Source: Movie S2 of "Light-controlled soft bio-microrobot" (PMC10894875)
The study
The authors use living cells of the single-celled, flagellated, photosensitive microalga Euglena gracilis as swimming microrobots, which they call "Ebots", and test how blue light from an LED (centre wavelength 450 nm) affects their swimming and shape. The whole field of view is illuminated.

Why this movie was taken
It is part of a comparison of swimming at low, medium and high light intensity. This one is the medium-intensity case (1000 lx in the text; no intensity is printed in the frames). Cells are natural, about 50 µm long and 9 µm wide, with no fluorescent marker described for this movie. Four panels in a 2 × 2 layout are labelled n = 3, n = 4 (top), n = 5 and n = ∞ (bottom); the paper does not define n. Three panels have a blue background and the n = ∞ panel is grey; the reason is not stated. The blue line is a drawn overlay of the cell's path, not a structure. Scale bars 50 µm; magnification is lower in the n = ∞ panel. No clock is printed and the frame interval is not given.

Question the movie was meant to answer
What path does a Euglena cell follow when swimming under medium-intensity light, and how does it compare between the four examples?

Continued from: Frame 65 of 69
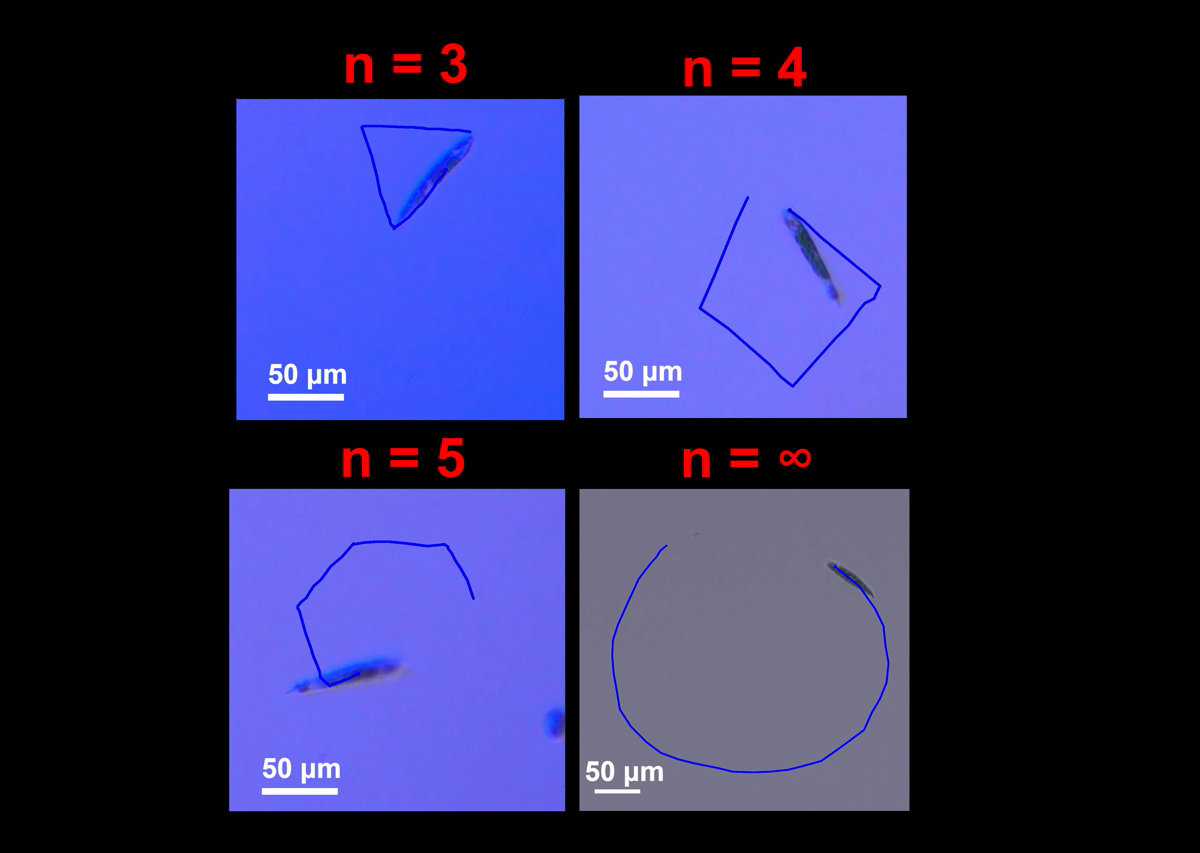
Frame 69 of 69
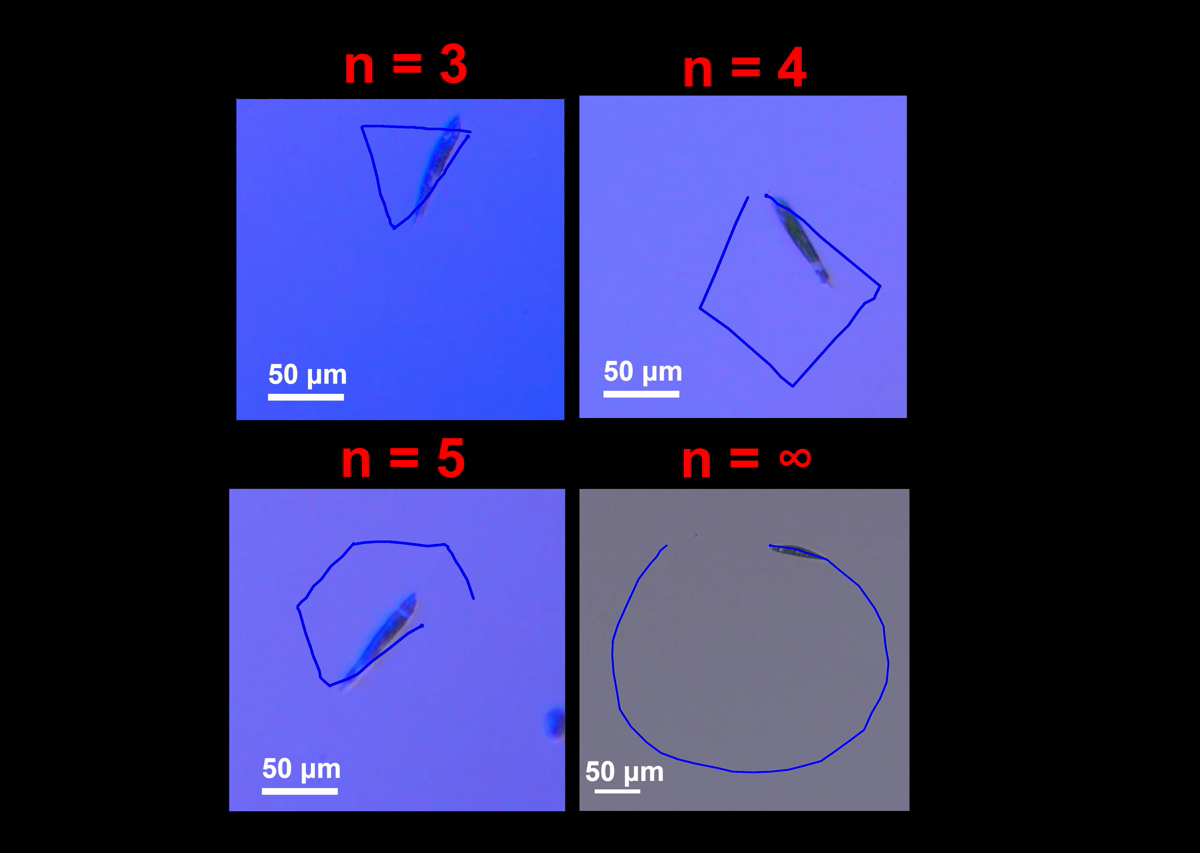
The n = 5 cell leaves its fourth corner and swims again, while the n = 3 cell begins its third. The n = 5 cell makes one last 20° swing, bringing the corner to about 85°, then turns barely 3° while advancing some 10 µm. The sideways flagellar thrust therefore fell off quickly rather than building further, but steering returns in steps of about 6° and 8–11° during forward swimming.

The n = 3 cell turns about 18° off the closed triangle for some 7–9 µm of travel, in the last two frames. The n = 4 cell swims 12–14 µm, nearly straight.

The n = ∞ cell tips back 10–15°, then turns 35–40° forward over some 65 µm, ending about 115 µm short of closing its circle. Its wobble has recurred about every 60 µm of travel, nearly a body length, which fits one tip per body roll.

All four cells thus circulate counterclockwise while extended: three alternate pivots with swimming, one steers in smaller swings without stopping. Light-biased beating is probable in the three strongly blue-lit panels; the n = ∞ cell's light is uncertain. Without resolved flagella or a dark control this movie cannot prove it.

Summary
*Euglena* steers by changing the stroke of one flagellum at its front end. In other work it switches between a swimming and a turning beat, the latter giving about 20° per beat (PMC11588070), and the step-up response needs the photoactivated adenylyl cyclase PACα (PMC13024336). With no clock, times here are frame numbers. At frames 17–26 all four cells swam forward, front end leading, with slight counterclockwise steering. From about frame 29 the n = 4 and n = 5 cells, and from 32 the n = 3 cell, alternated swimming with pivots in which front and tail swept opposite ways around a nearly still centre. A turning beat with sideways thrust probably drives these pivots. Corners recurred in n = 5 (from 38, 49 and 61), n = 4 (from 40 and 55) and n = 3 (from 48, and beginning at 68). The n = ∞ cell kept propelling itself while turning, with a regular wobble suggesting body roll. By frame 69 the bodies had rotated roughly 240–305°. All stayed extended, without stress-like rounding.

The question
Partly answered. All four cells follow counterclockwise loops instead of straight courses. Three trace polygon-like paths by alternating swims and pivots (frames 29–69); the n = ∞ cell swims a broad, nearly closed circle by steering without stopping (frames 26–69). n therefore probably means number of sides. Other work also reports polygons at about 500–1,500 lx (PMC11588070). The shapes are less regular than drawn: n = 5 corners range from about 48° to 85°, its pentagon stays open, and n = 3 only begins its third corner. The marker also slides along the bodies. One cell per panel, no intensity change and no dark control mean this movie alone cannot show that light caused these paths. The companion Movie S1 helps: its low-light cell keeps a wavy but straight course, its medium-light cell turns polygon corners, and its high-light cell spins only while the field is blue, then swims off. There a neutral field goes with weak or absent blue light, so the n = ∞ cell may not have received the same light as the others.

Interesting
1. All four cells turn the same way. This could reflect fixed asymmetry of the flagellum and photoreceptor, or chosen examples. Confidence is high for the observation, low for the cause. Score handedness in many unselected cells, with known optical orientation and chamber depth.

2. Turning may be paced by body roll. The n = ∞ cell wobbles regularly, about once every 60 µm of travel, and completed corners in the polygon cells lie about 45–60 µm apart along the path of the cell's centre. *Euglena* swims about 50 µm per roll in other work (PMC11588070). A corner could then be one roll's light response through eyespot shading, with n set by how far the cell turns each time. Confidence is moderate for the spacing, low for the cause: roll is not resolved, the wobble is sampled by only three distinct frames, and the pauses are repeated video frames. Track eyespot and roll phase with timestamps, and compare cells lacking the eyespot or the photoactivated cyclase.

3. The n = ∞ loop is about 270–310 µm across, whereas the n = 3 centre stays within roughly 65 µm, about a body length. Path size may depend on the balance of forward and sideways thrust, or on different light. Confidence is moderate, since illumination and playback rate may differ. Image flagella at high speed while varying light on the same cell.

